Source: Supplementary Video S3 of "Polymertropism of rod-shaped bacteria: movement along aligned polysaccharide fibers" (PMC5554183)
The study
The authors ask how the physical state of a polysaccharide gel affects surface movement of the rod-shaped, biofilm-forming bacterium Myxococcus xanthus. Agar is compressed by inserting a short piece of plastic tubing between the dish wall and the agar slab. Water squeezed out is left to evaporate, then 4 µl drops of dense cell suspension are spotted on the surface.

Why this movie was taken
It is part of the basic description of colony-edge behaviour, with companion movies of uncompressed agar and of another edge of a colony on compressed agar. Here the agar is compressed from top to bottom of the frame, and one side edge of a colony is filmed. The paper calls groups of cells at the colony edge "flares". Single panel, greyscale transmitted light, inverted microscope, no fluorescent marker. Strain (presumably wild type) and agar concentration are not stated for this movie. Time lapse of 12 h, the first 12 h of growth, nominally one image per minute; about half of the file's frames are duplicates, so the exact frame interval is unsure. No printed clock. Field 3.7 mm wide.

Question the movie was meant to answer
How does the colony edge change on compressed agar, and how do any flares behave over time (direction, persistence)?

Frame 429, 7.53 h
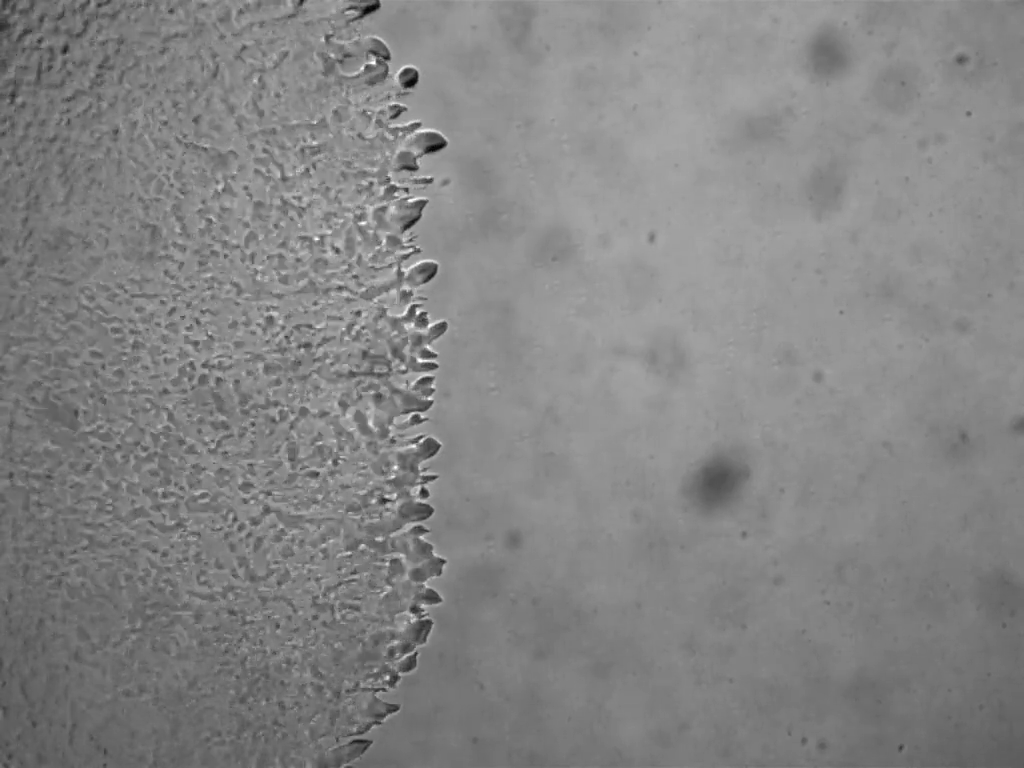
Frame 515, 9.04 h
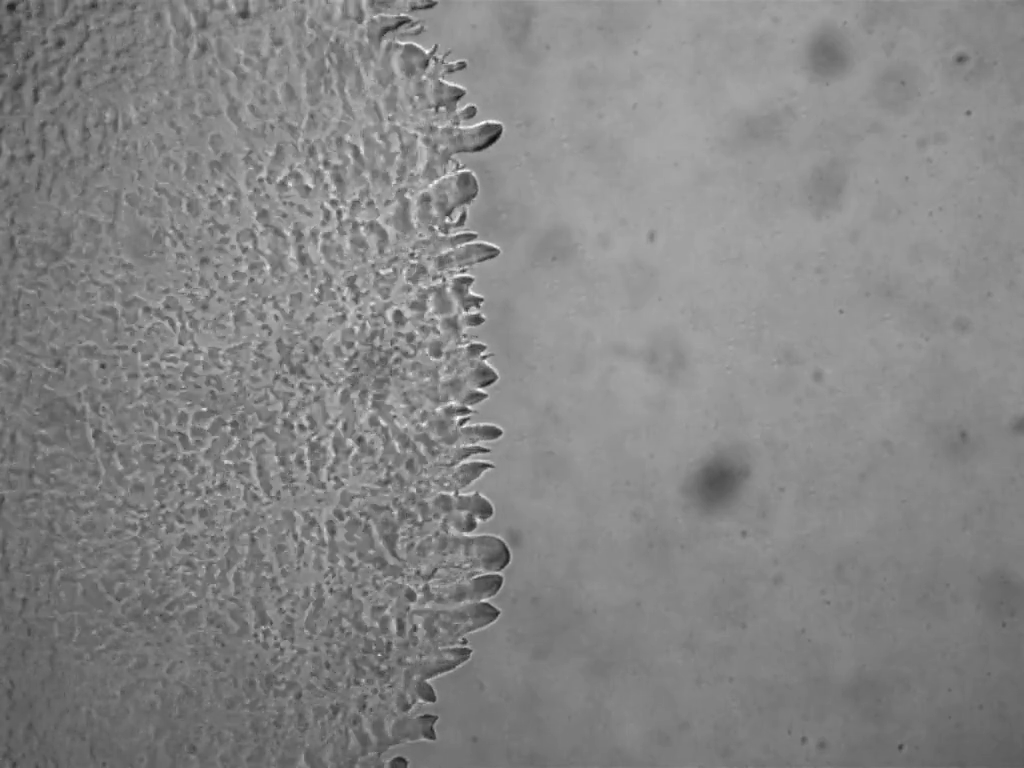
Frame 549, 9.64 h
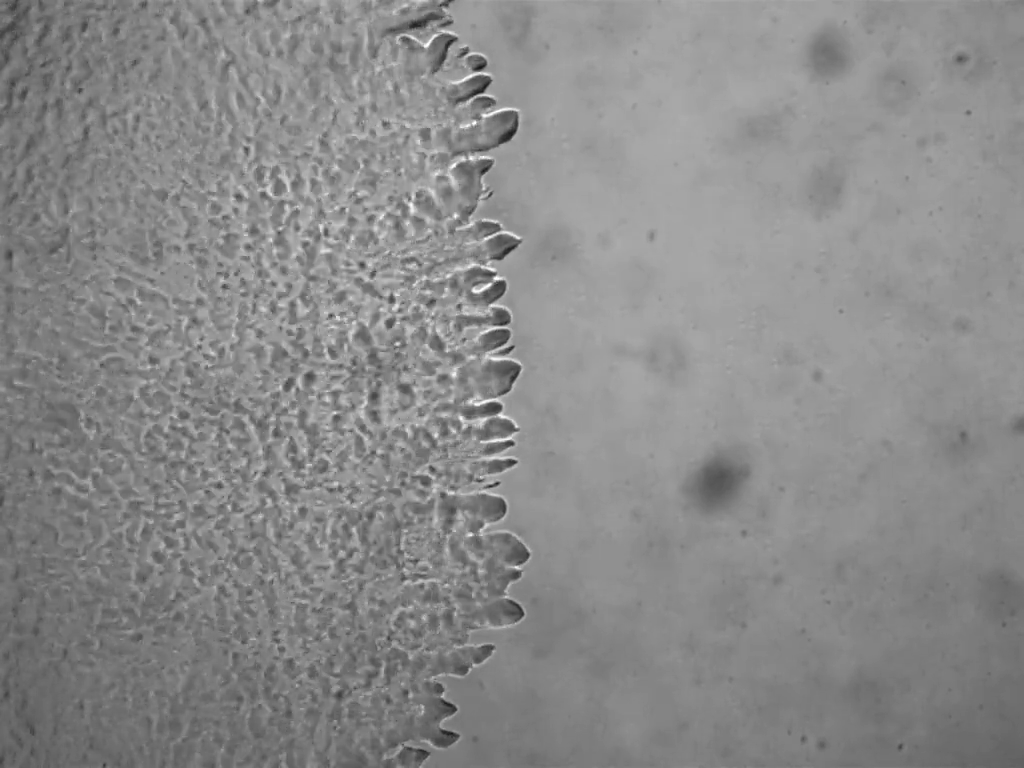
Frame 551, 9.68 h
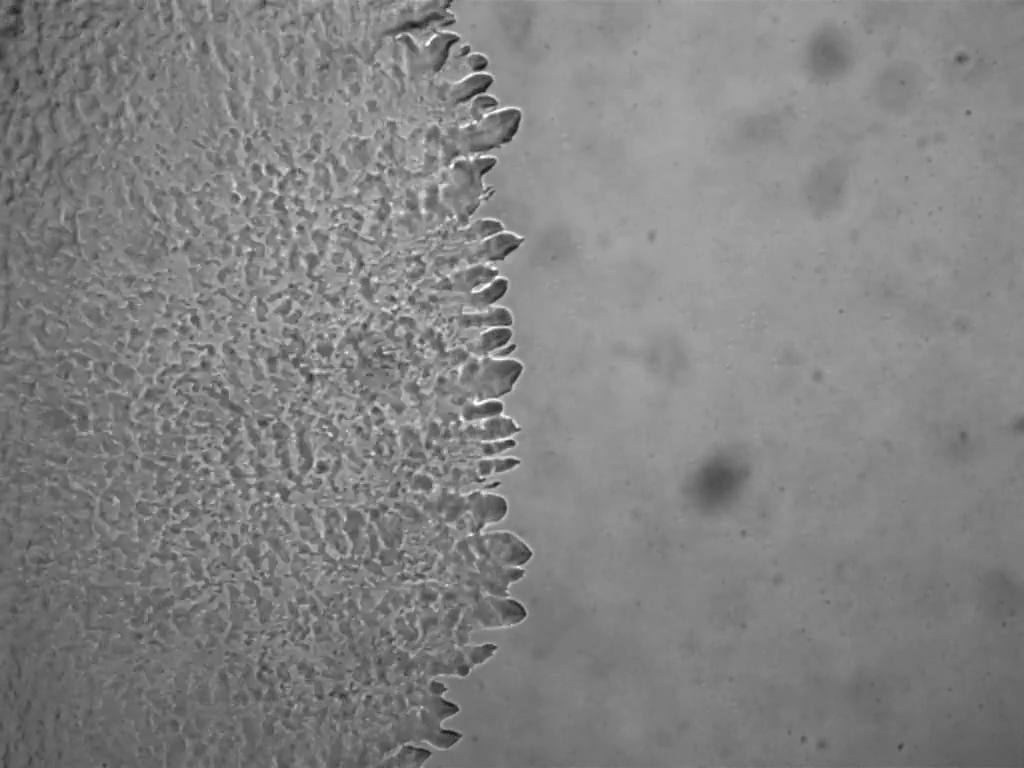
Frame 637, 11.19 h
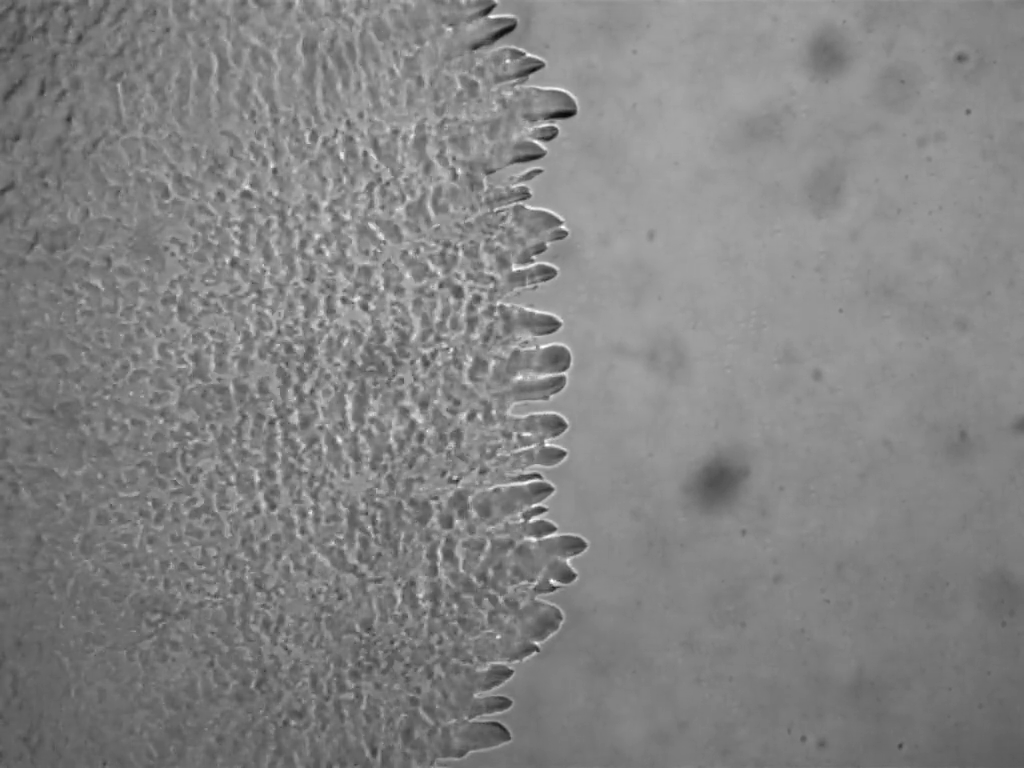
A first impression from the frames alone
Counter-travelling ripples arise with no mention of prey. Seen: patches elongated along the compression axis, with crests about 70-105 µm apart, move both outward and inward at about 9-11 µm/min and recur every 8-9 min (time-resolved notes). They are faint from about 7.2 h and clear from 8-8.3 h. Established: M. xanthus ripples when aligned cells reverse on head-on contact, best known on prey or during development. The background mentions neither here, and the earlier comparison found no such rhythm at the uncompressed side edge. Inference: compression may promote rippling by holding a thick layer on one axis. Thickness, age, medium or unreported prey could also explain it.

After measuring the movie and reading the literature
Bacterial ripples on squeezed agar without stated prey
In both of two movies on squeezed nutrient agar, parts of a Myxococcus colony show density waves passing through each other along one axis every 7-10 minutes; neither of two movies on unsqueezed agar showed strong waves, but weak ones could have been missed and there is only one movie per view.

First, the limits. There is one movie per view, no matched-density or debris control, and cells are not resolved. Whether compression causes what follows is untested, and one of the two uncompressed controls is insensitive to weak waves.

Myxococcus xanthus cells reverse direction, and crowds of aligned cells can form ripples: density waves that seem to pass through each other, best known over prey or during starvation. The first reader saw such waves behind a colony edge on compressed agar.

They are real. Outward-axis kymographs show a criss-cross lattice lasting hours. Spectra show a symmetric V with wavelengths of 60-125 µm, periods of 7-9 min and phase speeds of about 9-13 µm/min. Blank agar, shuffled frames and early hours lack it, and no kept frames are duplicates. The waves start near the front at about 5.5-6 h, earlier than the reader said. At 8.4 h they are found in 44 of 59 non-overlapping tiles.

The other compressed movie, S4, has them too, more weakly: 10 of 50 tiles. There outward is up, yet 43 of 46 positive tiles (overlapping count) run within 30 degrees of left-right, at right angles to compression. Together S3 and S4 show the axis following the compression geometry and not the outward direction.

Uncompressed S1 and S2 gave 0 of 35 and 0 of 40 tiles. Waves as strong as in S3 would have been seen in both (89-100% recovery). But waves as weak as in S4 were recovered in 125 of 145 tiles in S1 and only 46 of 161 in S2. S2 also has a faint broad ridge, short crossing lines and an intermediate score on a second metric. So strong ripples are excluded there; weak, disordered ones are not.

The paper discusses flares, spreading and gel fibres. I found no ripples in the text read, Figs 1, 5 and 6, or Supplementary Figs S1 and S3; Fig 1B and 1D show a bumpy texture with and without compression, which a still cannot interpret. The nearest opened paper saw wild-type ripples only on prey, on the same nutrient medium uncompressed. Debris can also induce ripples, and whether alignment causes rippling was left open.

My reading: ordinary rippling in an unusual setting (0.95 in S3), probably but not certainly helped by imposed alignment (0.5). Rivals are hidden weak ripples without compression, plate differences, debris and altered reversal on strained gel. The 1999 compression paper could not be opened. Replicate, density-matched plates with washed cells and sparse fluorescent cells would decide.

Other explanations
1. Ripples also occur on uncompressed agar, but weak, disordered and hidden by slow patches. For: S2 sensitivity only 46/161 for S4-strength waves, faint broad V ridge, intermediate 3.22 metric; Fig 1D shows surface texture on uncompressed colonies too. Against: S1 would have shown S4-strength waves (125/145) and has 0/35; S3-strength waves would be found in 89-100% of tiles in both. 0.4, at least in part.
2. Density, thickness, temperature or plate-to-plate difference. For: one movie per view; S1 has lower texture amplitude. Against: amplitude-matched tiles still differ at 7.6 h (S3 77%, S4 33%, S1 0/58, S2 0/12), though grey amplitude is not thickness, and S4 falls to 4% at 10.2 h. 0.35.
3. Lysed cells or debris in the dense inoculum as inducer. For: debris, peptidoglycan and other macromolecules induce ripples. Against: the same inoculum recipe is used with and without compression. As sole difference 0.15; as a permissive factor, open.
4. Stiffness or strain altering reversal frequency rather than alignment. For: reversal depends on stiffness. Not tested. 0.2.
5. Unreported prey or contaminant: none stated or visible, 0.03. Starvation: nutrient medium, start at about 6 h, 0.04.
6. Artefact (duplicates, aliasing, jitter, compression blocks): excluded by blank, shuffled and early controls and the two-way ridge, <0.02.
(Probabilities overlap.)

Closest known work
Nearest: PMC8570273 (opened), Ritchie et al 2021. Wild type DK1622 on CTTYE with 0.4, 1.0, 1.5% agar and on prey, filmed every minute for 25 h; ripples observed only on prey. Same medium and similar age; differs in no compression. Left as new: two-way waves on compressed CTTYE with no stated prey, with a common axis at right angles to compression, in two movies.
PMC3459850 (opened), Zhang et al 2012: predatory ripples and side-to-side reversal model; cites about 70 µm ripples and a wave period of about 10 min, similar to here; prey present. States that causality between rippling and alignment is not obvious.
PMC4880591 (opened), review: ripples in development and with debris, peptidoglycan or many macromolecules, so ripples without live prey are already known.
PMC10803039 (opened): reversal depends on substrate stiffness; no compressed-agar ripples in passages read.
PMC11752065 (opened): stiffness and expansion; no hit for ripple, wave, reversal.
Not available: PMC1540073 (Berleman 2006) and the id tried for Fontes & Kaiser 1999. The latter is the most likely place for an earlier report.

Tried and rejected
Onset at 7.2 h rejected for about 5.5-6 h. Whole-box spectra alone rejected for S1/S2, because slow patches dominate; replaced by tiles in all directions, amplitude matching and injected ripples. First tile script gave no output. A flat statement that ripples are absent on uncompressed agar is rejected: S4-strength ripples were recovered in only 46/161 S2 tiles. Tile threshold >3 alone is not safe, as shuffled frames reach it in 0-37% of tiles; >6 and axis clustering were added. Stronger sign of travel (in or out) not calibrated. Single-cell reversals, thickness, strain and even-numbered frames could not be tested.

